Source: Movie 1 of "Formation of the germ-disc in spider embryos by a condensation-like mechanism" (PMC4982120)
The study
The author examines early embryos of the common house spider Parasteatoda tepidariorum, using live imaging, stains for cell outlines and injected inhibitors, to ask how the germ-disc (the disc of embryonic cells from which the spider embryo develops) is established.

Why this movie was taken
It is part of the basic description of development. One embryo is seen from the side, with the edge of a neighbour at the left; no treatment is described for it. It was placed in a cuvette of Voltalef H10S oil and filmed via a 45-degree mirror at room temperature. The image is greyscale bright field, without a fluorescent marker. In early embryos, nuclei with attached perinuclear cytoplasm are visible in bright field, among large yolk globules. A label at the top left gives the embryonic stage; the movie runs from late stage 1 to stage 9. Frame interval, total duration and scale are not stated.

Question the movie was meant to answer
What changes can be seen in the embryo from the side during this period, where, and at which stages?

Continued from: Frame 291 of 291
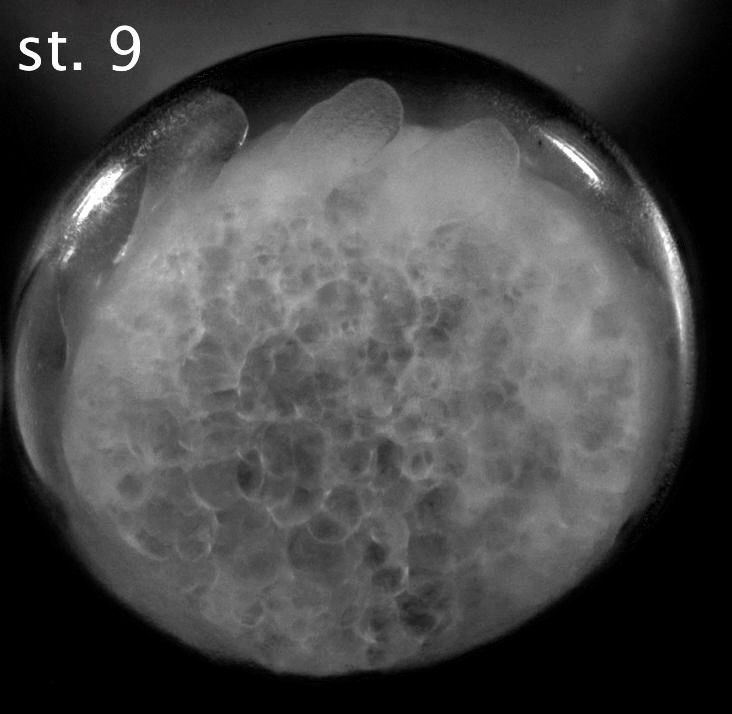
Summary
The spider egg builds a body by concentrating dispersed cells on one side of its yolk. Only frame numbers and stages give the timing here; in a companion top-view movie of another embryo, stages 3 to 8 begin at roughly 14, 20, 25, 35, 42 and 50 h. At late stage 1 (frame 1), scattered nuclei in cytoplasmic islands reach the surface. By frames 19–21 they have multiplied about threefold over in doublings, partly asynchronously, and the egg content has drawn away from its envelope. By stage 3 (frame 37), cells converge toward one flank around an opaque spot, and by early stage 4 (frame 63) they form a closed germ-disc. Rolling overlaps this condensation, is fastest around frames 49–69 and ends near frame 79 with the disc facing upward. During stage 5 (to about frame 143) the cumulus moves from the disc centre to the rim. In this species its Dpp signalling is known to induce the dorsal field; here, tissue thins in its wake, stretches and opens during stage 6 (frame 165). From then until about frame 219 the near side travels downward again, so germ-band formation is seen through whole-embryo turning. Limb buds appear around the stage 8–9 transition (frame 257) and elongate by frame 291.

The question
The movie answers this partly: the sequence is clear, its mechanisms less so. The surface first fills with cells and separates from the upper envelope (frames 1–21, stages 1–2). Cells gather toward one flank and leave the opposite margin sparse (frame 37, stage 3), then close into a disc (frame 63, early stage 4), probably helped by yolk leaving the cells. The cumulus crosses toward the visible rim (frames 107–143, stage 5), the dorsal field opens there (frame 165, stage 6), the germ band forms (frames 199–219, stages 7–8) and limb buds grow (frames 257–291). Convergence is separable from rolling, because opposite sides move toward each other. Bright field cannot apportion division and yolk loss, follow deep cells or establish head and tail.

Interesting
1. A crowded patch precedes disc closure (from about frame 13) and condenses into the opaque spot by frame 31. The internalisation site, or even the disc centre, may therefore be chosen early. I am fairly confident that the patch becomes the spot, but not that it organises the disc. Nuclear and membrane labelling with lineage tracing, plus ablation of the patch, would test this.

2. The embryo rotates until the disc lies uppermost (to about frame 79), since spot, rim and yolk-side cells rise together; in the top-view companion the spot likewise moves from the edge to the centre. It rolls again, the opposite way, once the dorsal field opens (frames 145–219). Both fit lighter, yolk-poor tissue floating up and the balance shifting as tissue is redistributed. Rotation is fairly certain, its cause is not. Reorienting embryos after disc formation and tracking whether they right themselves would test it.

3. Several yolk-side cells become branched or surrounded by clustered vesicles (frames 107–143). They may be spreading cytoplasm around yolk or taking it up and processing it, rather than serving only as cover. I am unsure, because deep and surface cells overlap. Membrane and endocytic markers, followed by electron microscopy, would distinguish these roles.

